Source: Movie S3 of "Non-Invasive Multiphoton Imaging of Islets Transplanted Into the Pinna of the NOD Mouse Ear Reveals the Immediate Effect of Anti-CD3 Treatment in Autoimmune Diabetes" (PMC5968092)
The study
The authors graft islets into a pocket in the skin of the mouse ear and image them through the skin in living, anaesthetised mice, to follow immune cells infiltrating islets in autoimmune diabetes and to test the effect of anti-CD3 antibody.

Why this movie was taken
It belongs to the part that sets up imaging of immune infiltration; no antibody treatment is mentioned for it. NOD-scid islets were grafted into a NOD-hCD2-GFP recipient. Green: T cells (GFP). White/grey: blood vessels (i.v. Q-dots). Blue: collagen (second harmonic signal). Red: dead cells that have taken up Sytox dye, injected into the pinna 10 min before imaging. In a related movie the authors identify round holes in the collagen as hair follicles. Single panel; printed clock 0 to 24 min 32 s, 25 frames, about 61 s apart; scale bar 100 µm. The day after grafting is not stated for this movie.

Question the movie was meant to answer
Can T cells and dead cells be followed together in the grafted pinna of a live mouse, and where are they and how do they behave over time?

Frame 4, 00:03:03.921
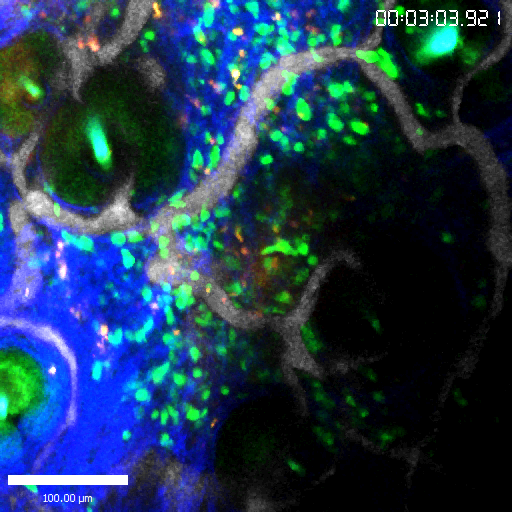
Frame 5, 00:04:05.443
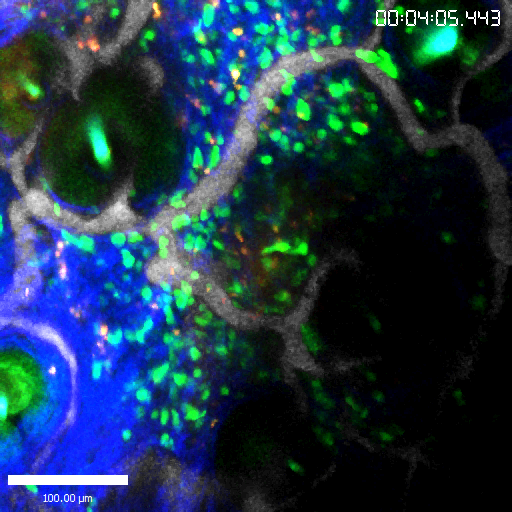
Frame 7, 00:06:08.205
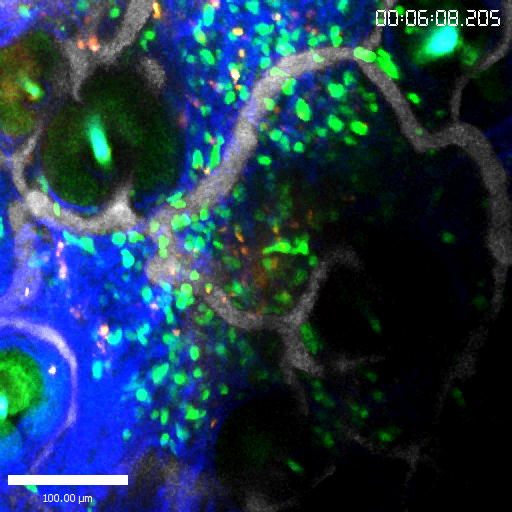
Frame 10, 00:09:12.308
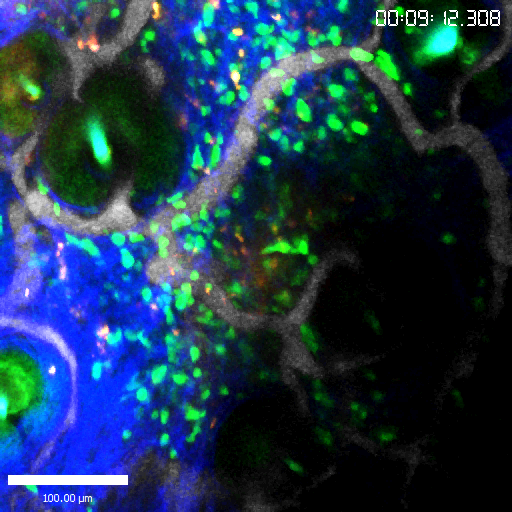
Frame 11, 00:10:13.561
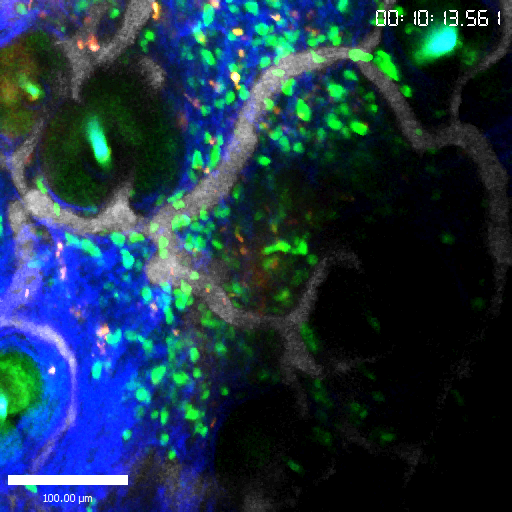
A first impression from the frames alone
A silent perifollicular vessel begins carrying Q-dots within one interval and stays filled. Seen: the arc is absent in frames 1-3 and present over its visible length in frame 4. It stays filled to the end, while the follicle, collagen and neighbouring Sytox bodies stay sharp and in place. Its signal looks strongest soon after filling and duller late. Before filling, I see no obvious empty track in the collagen, so the vessel was probably collapsed or filled with unlabelled contents. Known: skin microvessels open and close under arteriolar control. Inference: a closed or plugged segment was recruited or unblocked. One lasting switch looks more like release of a plug, or relaxation under anaesthesia, than rhythmic vasomotion. It also means a Q-dot map taken at one moment can miss vessels beside a graft.

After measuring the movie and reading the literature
Skin vessel beside a follicle suddenly fills
In one movie of a living mouse ear carrying an islet graft, one dark small blood vessel curving round a hair follicle filled with circulating dye within about a minute and stayed filled for the remaining 21 minutes, with no comparable jump in any other vessel in view.

Skin receives more capillaries than it perfuses at any instant (established knowledge), and this movie seems to catch one being turned on: one vessel, one event, one mouse. The cause cannot be tested here, because the movie has no red-cell flow, vessel-wall label or z-stack.

A vessel about 5-9 µm wide curves round the lower-left hair follicle. For three frames it carries no detectable Q-dots. In frame 4 its whole visible 160 µm is bright, and it stays so to the end. Arc signal goes from 13 to 86 while the flanks stay near 11. A filter shaped like the vessel finds nothing beforehand, with a limit near 7% of the later signal.

The usual artefacts fail. The tissue does not move between frames 3 and 4; with the vessel masked these frames match as well as any neighbours, and the follicle outline keeps its size. Four of five reference vessel patches fall and the fifth stays in its range, against a second injection. A local out-of-plane change cannot be wholly excluded.

Some measurements are less tidy. The far end goes on brightening after frame 4, one stretch drifts up by under 4% before it, and a nearby vessel brightens slowly throughout. Two details of the first reading fall: the late dulling is general, with late focus drift, and the missing empty track means nothing because collagen is nearly saturated.

A closed or cell-filled vessel opening to plasma is the likely event. Anaesthetic relaxation or redistribution, release of a cell plug, and relief of pressure from the Sytox injection all remain open. Medetomidine is in the main-site methods, and dexmedetomidine lowers skin perfusion with recovery by 15 minutes.

No lasting fill appears in the five other movies, though drift, fading and fragmented detection make that zero weak. One, Movie S8, shows a related event: a branch falls from 129 to 48 in one frame, a crossing branch rises from 51 to 134 in the next, while the collagen is still and the parent vessel nearly steady. The first branch recovers partly, to 107, then slips to 80. No Sytox is stated there.

The paper mentions neither event; it cites S3 for cell death only and notes follicle vessel loops for S1. Obstructed capillaries in live mouse skin and intermittent perfusion from arteriolar closure are published. This is a clean single example of known behaviour. It illustrates that one dye snapshot can miss a vessel.

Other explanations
1. Vessel already filled just out of plane: about 5%. For: depth sampling unknown for this movie, no z-stack, so a purely local tilt cannot be excluded; slow focus drift does occur late. Against: collagen, follicle and Sytox bodies inside and beside the arc unchanged across frames 3-4.
2. Second Q-dot bolus: <1%. Four of five reference vessel patches fell and the fifth stayed in its range.
3. Display, splice or duplicated-frame artefact: about 1%. The change is confined to one anatomical tube.
4. Lymphatic uptake or leakage of dye: about 1%. Abrupt fill, no rise in the flanks.
5. New vessel growth: <1%; far too fast.
6. Rhythmic vasomotion as the cause of opening: one 21-min-long state argues against fast cycles; cycles longer than the movie are not excluded.

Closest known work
Nearest: PMC12675291 (opened at passages): two-photon imaging of live mouse skin; some capillary segments show obstructed red-cell and i.v. dextran flow; reperfusion after laser clots on days 1-7. Same: individual unperfused skin capillaries. Left as new: only that a single spontaneous dye-filling switch, in a vessel round a follicle in a grafted NOD ear, is caught between two frames a minute apart.
PMC6345695 (opened at passages): arteriolar closure gives intermittent capillary perfusion in hamster skin-chamber muscle; dilatation perfuses all capillaries. Differs: rhythmic, muscle, hamster.
PMC10495839 (opened at passages): spontaneous capillary stalls in mouse cortex, most <8 s, fewer around dilatations. Differs: brain, short, dye stays between stalled cells.
PMC6048163 (opened at passages): mouse ear dermis; says temporarily empty vessels can be analysed by time-lapse. Same tissue; no such event in the passages read.
PMC3581585 (opened at passages): ear dermis; separates perfused from non-perfused vessels by i.v. dextran.
PMC3878498 (opened at passages): biphasic skin perfusion after dexmedetomidine; bulk Doppler.
PMC9204343 (abstract only): recanalisation of plugged brain capillaries.

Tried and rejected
Tested and rejected: stage shift, focus jump, duplicate frames, second bolus, field-wide gain change. Looked for a faint pre-fill trace: none above about 7%, though one fifth drifts up by under 4%. Looked for a negative track in the collagen: unusable, blue saturated. A nearby vessel (x 95-140, y 215-240) brightens slowly from frame 1 to 25 (97 to 131) with no step at frame 4; not counted as linked, but a gradual flow shift is not excluded. Detector hits elsewhere: S2 at frame 16 coincides with displacement dipoles; S4 hits are small; S6/S7 hits are blob-like slow changes with fading. Only S8 held up.

